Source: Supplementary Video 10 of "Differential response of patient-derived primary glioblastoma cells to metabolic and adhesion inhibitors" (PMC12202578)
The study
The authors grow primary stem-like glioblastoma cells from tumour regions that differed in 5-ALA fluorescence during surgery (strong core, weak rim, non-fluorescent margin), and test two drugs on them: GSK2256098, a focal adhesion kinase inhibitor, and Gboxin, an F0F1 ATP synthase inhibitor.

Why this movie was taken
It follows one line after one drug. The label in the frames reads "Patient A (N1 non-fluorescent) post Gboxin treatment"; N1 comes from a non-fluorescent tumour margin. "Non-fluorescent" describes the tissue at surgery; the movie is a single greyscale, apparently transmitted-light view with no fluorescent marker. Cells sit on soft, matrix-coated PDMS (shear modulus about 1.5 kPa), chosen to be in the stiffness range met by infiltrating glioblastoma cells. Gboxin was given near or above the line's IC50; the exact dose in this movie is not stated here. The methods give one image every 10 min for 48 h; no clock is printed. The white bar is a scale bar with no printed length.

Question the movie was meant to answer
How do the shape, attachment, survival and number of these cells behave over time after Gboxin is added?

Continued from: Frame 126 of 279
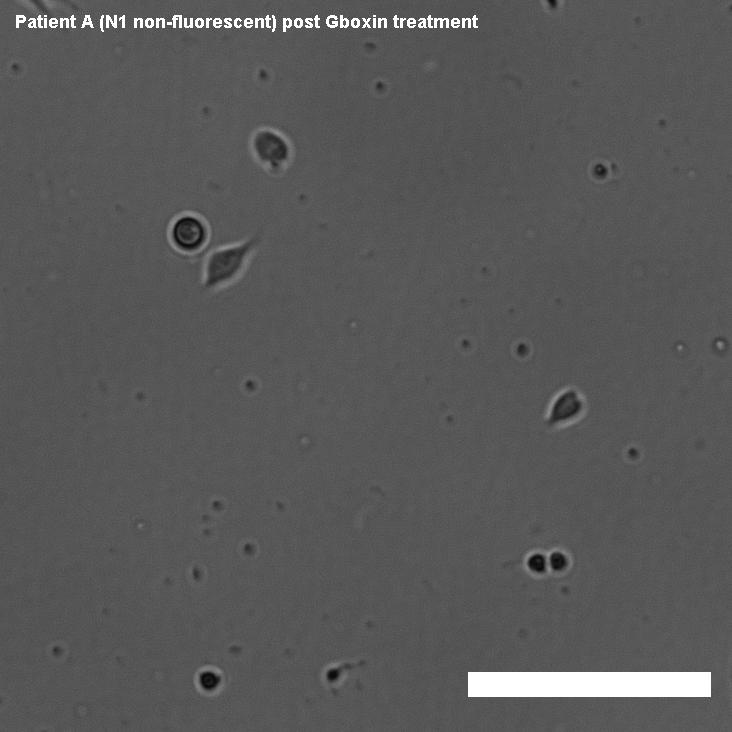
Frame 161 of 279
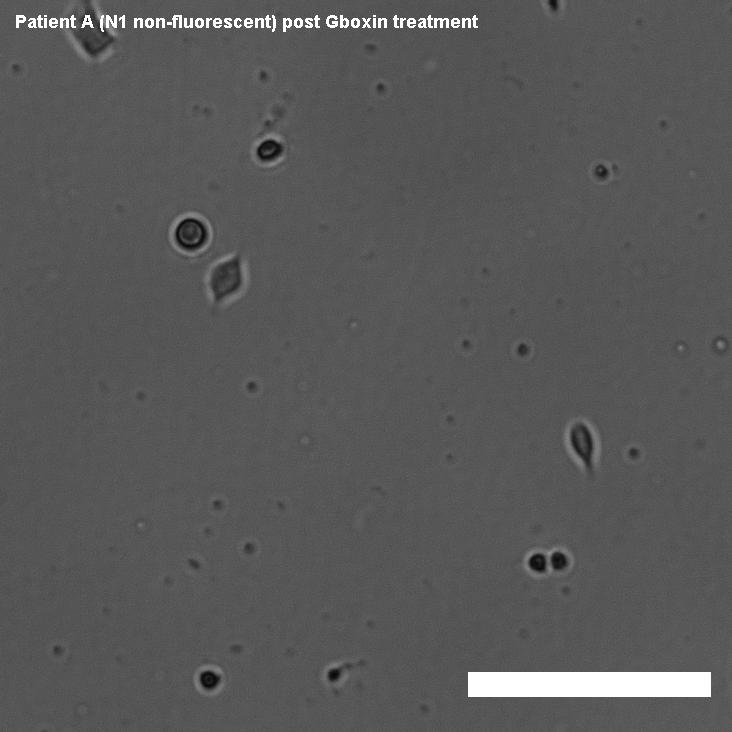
The poorly spread daughter of the first division now very probably dies by apoptosis. She keeps a flattened body with a small lobe at her edge for nearly four hours, then rounds and within about an hour collapses into two dense, unequal bodies. An hour later only one small, refractile remnant remains, trailing faint granules. Division is unlikely because so much cell volume is lost, although failure to respread would confirm death. Caspase-driven myosin contraction probably broke her up. My frame 126 reading of reversible blebbing held for that episode, but the recovery did not last, and an energy deficit from Gboxin is a possible, unproven cause.

Her sister renews contact with the inert sphere, then breaks away, extends a long process and shortens, still attached. The migratory cell now rounds four times but regains a tapered shape within 10 to 30 minutes each time. It grips often but briefly, and after its first advance it stays near one place. A cell crawls in from the field's edge. At roughly 27 hours, survival is therefore uneven; the earlier dead remnants stay unchanged.

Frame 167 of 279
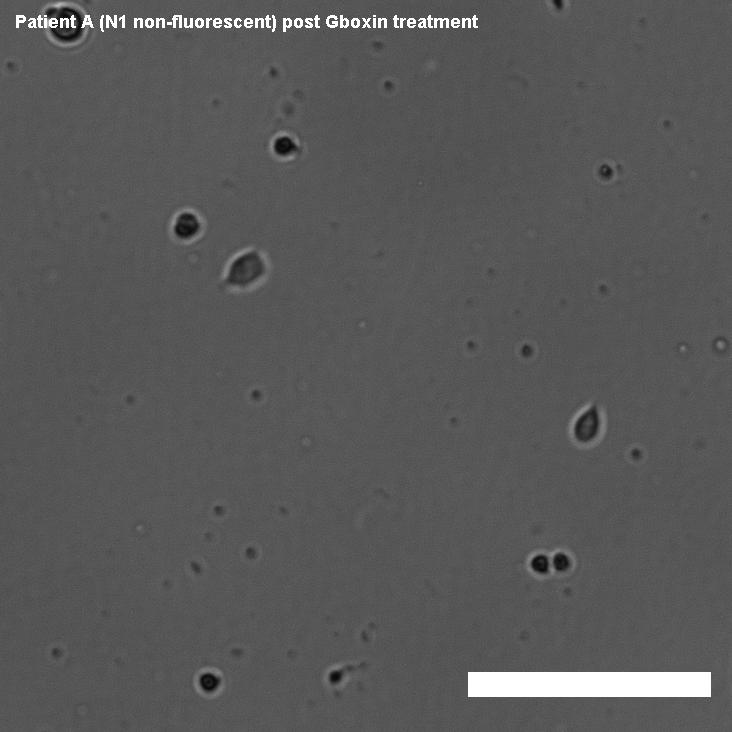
The long-inert sphere beside the first-division daughter probably dies now. It stays smooth and refractile for ten minutes, turns mottled within the next ten, then in one further ten-minute step loses about 30% of its projected area and becomes a dark, lumpy body that keeps shrinking slightly for half an hour. It shows no blebbing or fragments beforehand, unlike the cells that died earlier. The speed suggests its membrane had kept it swollen and intact until ion balance or cortical integrity failed; late apoptosis or necrotic membrane failure would both fit, and lobing before a recovery cannot yet be excluded. Gboxin-induced ATP loss is a possible trigger.

The sister that collapsed by frame 161 condenses further in the same ten minutes, without respreading, which supports her death. The surviving daughter elongates, pulls in one end, extends it again and then recoils. The migratory cell rounds, regrows its process within about 20 to 30 minutes and then points the opposite way, so both still remodel actin and adhesions. The cell that crawled in from the field's edge rounds within ten minutes and remains spherical: mitotic entry and loss of adhesion are both possible.

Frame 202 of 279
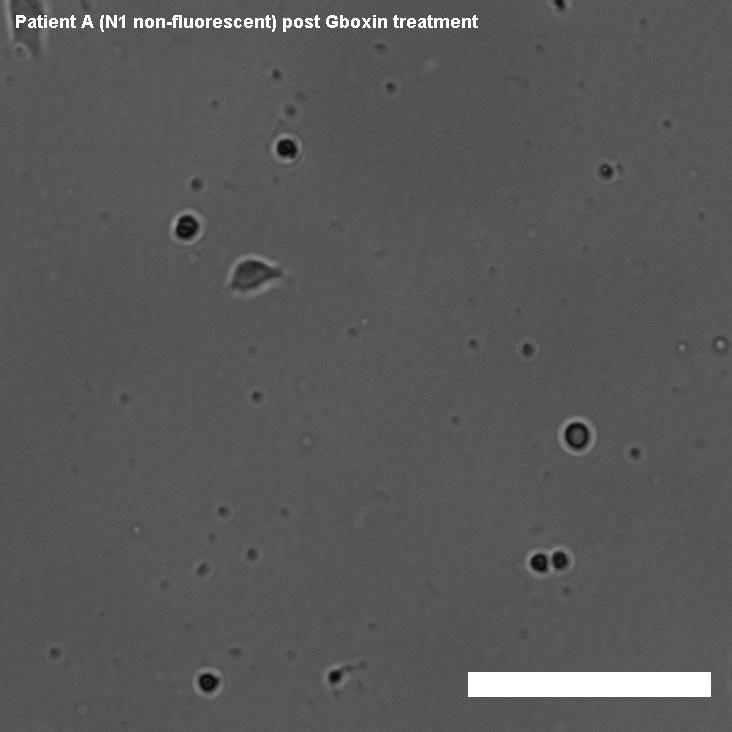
The sphere that collapsed by frame 167 is now confirmed dead, as is the first-division daughter lost before it. Over almost six hours neither regains volume nor respreads, and both stay dense and fixed in place like the older remnants.

Three cells in view still act alive at about 33 hours, but unevenly. The surviving first-division daughter stays attached and repeatedly moves her pointed end to a new side, yet hardly travels. She can still assemble actin and contract, but probably cannot stabilise one front for long. The migratory cell rounds within an hour, briefly regains a lemon shape, then spends more than three and a half hours as a nearly smooth sphere of constant size. Weak adhesion, mitotic entry or an ATP shortfall all fit, though mitosis would usually be shorter, and it has recovered from longer rounding.

The cell at the field's edge stays rounded, becomes lumpy for about half an hour and rounds again, then by about three hours flattens, extends a long process and largely leaves view. It was therefore viable; only one spreading cell is seen, so division cannot be counted, though a sister could lie outside the field.

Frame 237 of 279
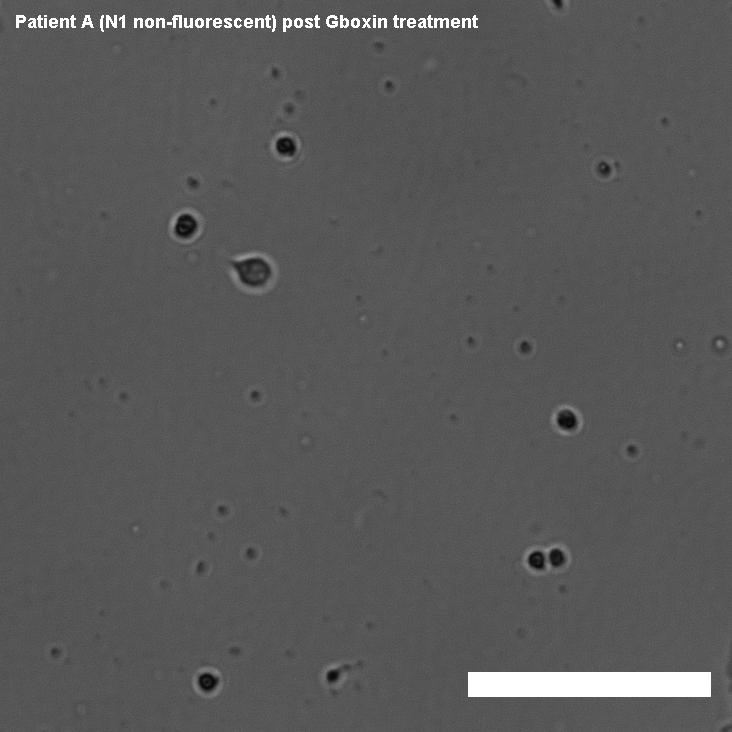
The migratory cell now very probably dies by apoptosis. It stays a smooth sphere for about two and a half more hours, turns lobed over the next 40 minutes or so, and little more than an hour after lobing began is a dense body with about two-fifths less projected area, which neither splits nor respreads for the last two hours. Its earlier roundings, even one of more than five hours, kept their size and ended in respreading, so the mitotic entry and simple detachment considered at frame 202 now look unlikely. Caspase-driven myosin contraction would produce the lobes, and loss of ions and water the shrinkage. An energy deficit from Gboxin is plausible but unproven.

The surviving first-division daughter keeps a point on one side for about two hours, then shortens, points elsewhere, nearly rounds and ends with a short point on the opposite side. She still builds protrusions, but spreads less and barely travels, probably because her adhesions are short-lived.

The cell at the field's edge leaves view, so its fate is unknown. At roughly 39 hours she is the only clearly viable cell in view; older remnants are unchanged.

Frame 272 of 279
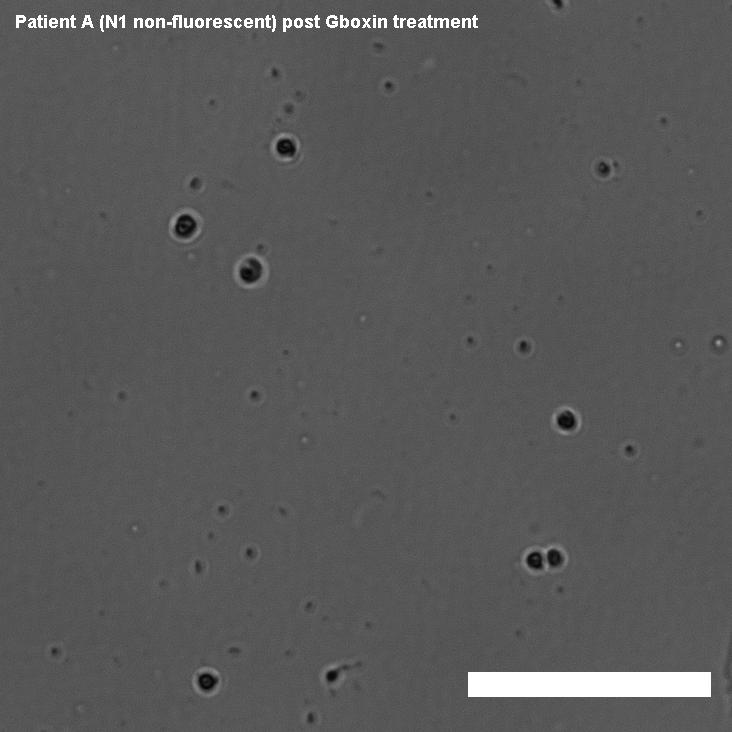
The last clearly viable cell in view, the surviving first-division daughter, now probably dies. For the first two hours she still remodels actin and adhesions, going from several corners to a teardrop with a long process pointing a new way. She then pulls that process in, rounds over the next two to three hours with only short points, and becomes a smooth, refractile sphere that slowly gets smaller. Ten minutes before the end of the interval she changes abruptly: in one step she loses about a third of her projected area and turns dark and mottled. A small body then lies beside her that could be a bleb or drifting debris.

Rounding then lobing also preceded the earlier divisions, but volume loss without a cleft, and without fragments, is how the inert sphere beside her ended. Sudden failure of her membrane to hold ions and water would explain it, after apoptosis or energy collapse; she has not been followed long enough to exclude recovery. An energy deficit from Gboxin is possible, though some 45 hours on soft matrix could contribute.

The migratory cell neither respreads nor regains volume over nearly six hours, confirming its death; older remnants are unchanged. A thin process reaches in at the field's edge for a couple of hours, so a cell outside may remain attached.

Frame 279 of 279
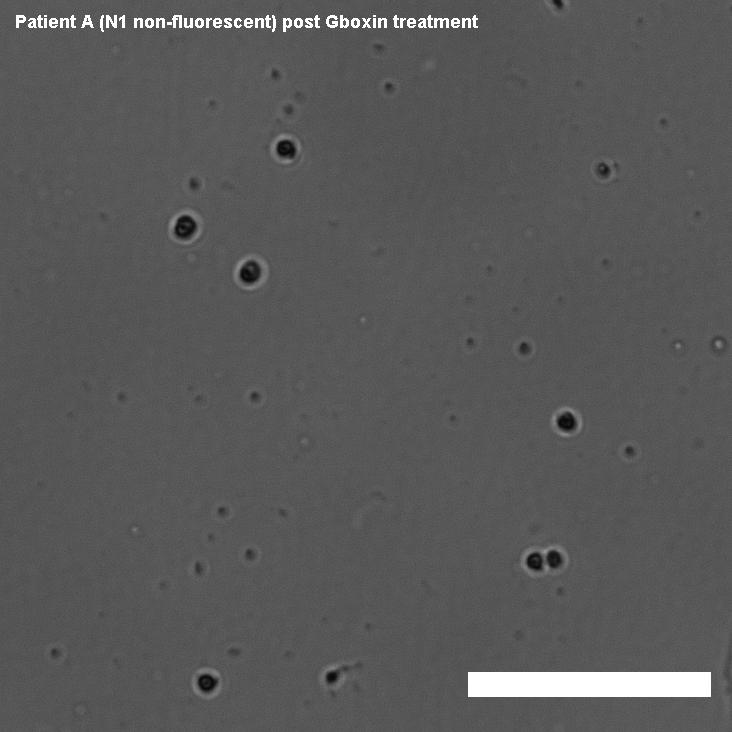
The last first-division daughter does not recover, which makes her death more likely. Over about 70 minutes she stays rounded in one place, becomes slightly more uniformly dark, and neither respreads nor regains volume. The small body beside her is gone within ten minutes and similar ones come and go nearby, so it was drifting debris rather than a bleb. Rounded cells here have respread after hours, but none did so after an abrupt loss of size like hers, so her death is very probable though not confirmed. The older remnants are unchanged.

By about 46 hours, no clearly viable cell remains within the field, although cells that left it may survive. After Gboxin was added, these cells could still adhere, migrate and divide at least twice, then collapsed at scattered times from about 11 hours onward. That delayed, staggered loss would suit gradual energy failure, with cells differing in glycolytic reserve or mitochondrial drug uptake. Cells of the same line showed no such collapse in about 20 hours before treatment, which makes a drug effect more likely. That record is shorter and not run in parallel, so culture stress on soft matrix could also contribute.

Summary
Glioblastoma cells spread and crawl by coupling integrin adhesions to actin assembly and myosin contraction, all of which need ATP. Gboxin is reported to block mitochondrial ATP synthase. Here, cells kept working for hours after treatment. Two of the initial spheres spread within 1 h. The central cell divided at about 3.5 h, and both daughters had spread by 5.7 h. A second cell produced an attached pair that had behaved as two cells by about 12 h. The migratory cell repeatedly rounded and respread, so its loss of grip was often reversible.

Collapse was staggered. The lower sphere blebbed from about 8.5 h and shrank at about 11 h; the attached pair followed at 14.5 and 15 h. One first-division daughter broke up between 25 and 26 h, the upper sphere collapsed at 27 h, the migratory cell at 36 to 37 h, and probably the last daughter at 45 h. The five original cells and two extra daughters account for all seven dense bodies at 46 h. Failing ATP could explain this, but energy was not measured. Related S-Gboxin raised lactate output and glucose use in glioblastoma cells and did not reduce viability after short exposure [PMC13066480], which would suit a delayed death.

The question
The movie answers the question clearly as a description of these cells, but only partly for the effect of Gboxin. Cells first spread, polarised and moved, with repeated rounding (frames 3–75). Number rose from five to seven through two divisions, the first firmly supported (frames 20–35) and the second very probable (frames 32–75). Attachment and volume were then lost at scattered times (frames 51–279). Six cells are dead by lasting shrinkage and failure to respread; the seventh is very probably dead. Cells that left the field have unknown fates.

A movie of the same line before treatment helps. Over 123 frames (about 20 h at the same interval) its cells also rounded for up to about 3.5 h and respread, and divided at least twice, but none left a shrunken remnant; with Gboxin, three of seven cells had collapsed by 15 h. Death, not rounding, is therefore what differs. The comparison uses few cells and is not a parallel control, and survival varied: in a Gboxin movie of another margin line from this patient (N2), some cells died while others were still spread near 47 h. Without a viability dye, the mode of death is not proved.

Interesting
First, collapse often ended in one abrupt step. After blebbing (the pair) or as a smooth sphere (the upper sphere and last daughter), cells lost about 30 to 40% of their projected area and their bright rim within ten minutes (high confidence in the step). It may mark the moment the membrane stops holding ions and water, separate from earlier blebbing (moderate to low confidence). A membrane-permeability dye with a caspase reporter and a mitochondrial potential dye would test the order.

Second, the second-division sisters, still in contact, collapsed half an hour apart, whereas the separated first-division sisters collapsed some 18 to 20 h apart. Contact or a shared inherited state might synchronise death. In a cisplatin-treated colon cancer line, sisters shared fate often and closeness did not explain it [PMC6299096]. The timing is clear, but two pairs make the cause speculative; many sister pairs could be tracked with and without contact.

Third, the migratory cell recovered from roundings lasting from about 10 minutes to over 5 h, always keeping its size, before its final collapse. Rounding is therefore a poor sign of death here, while loss of size is a good one (high confidence). Whether the longest roundings reflect ATP dips or weak adhesion is unknown; an ATP sensor combined with vehicle controls and varied stiffness or matrix could separate these.

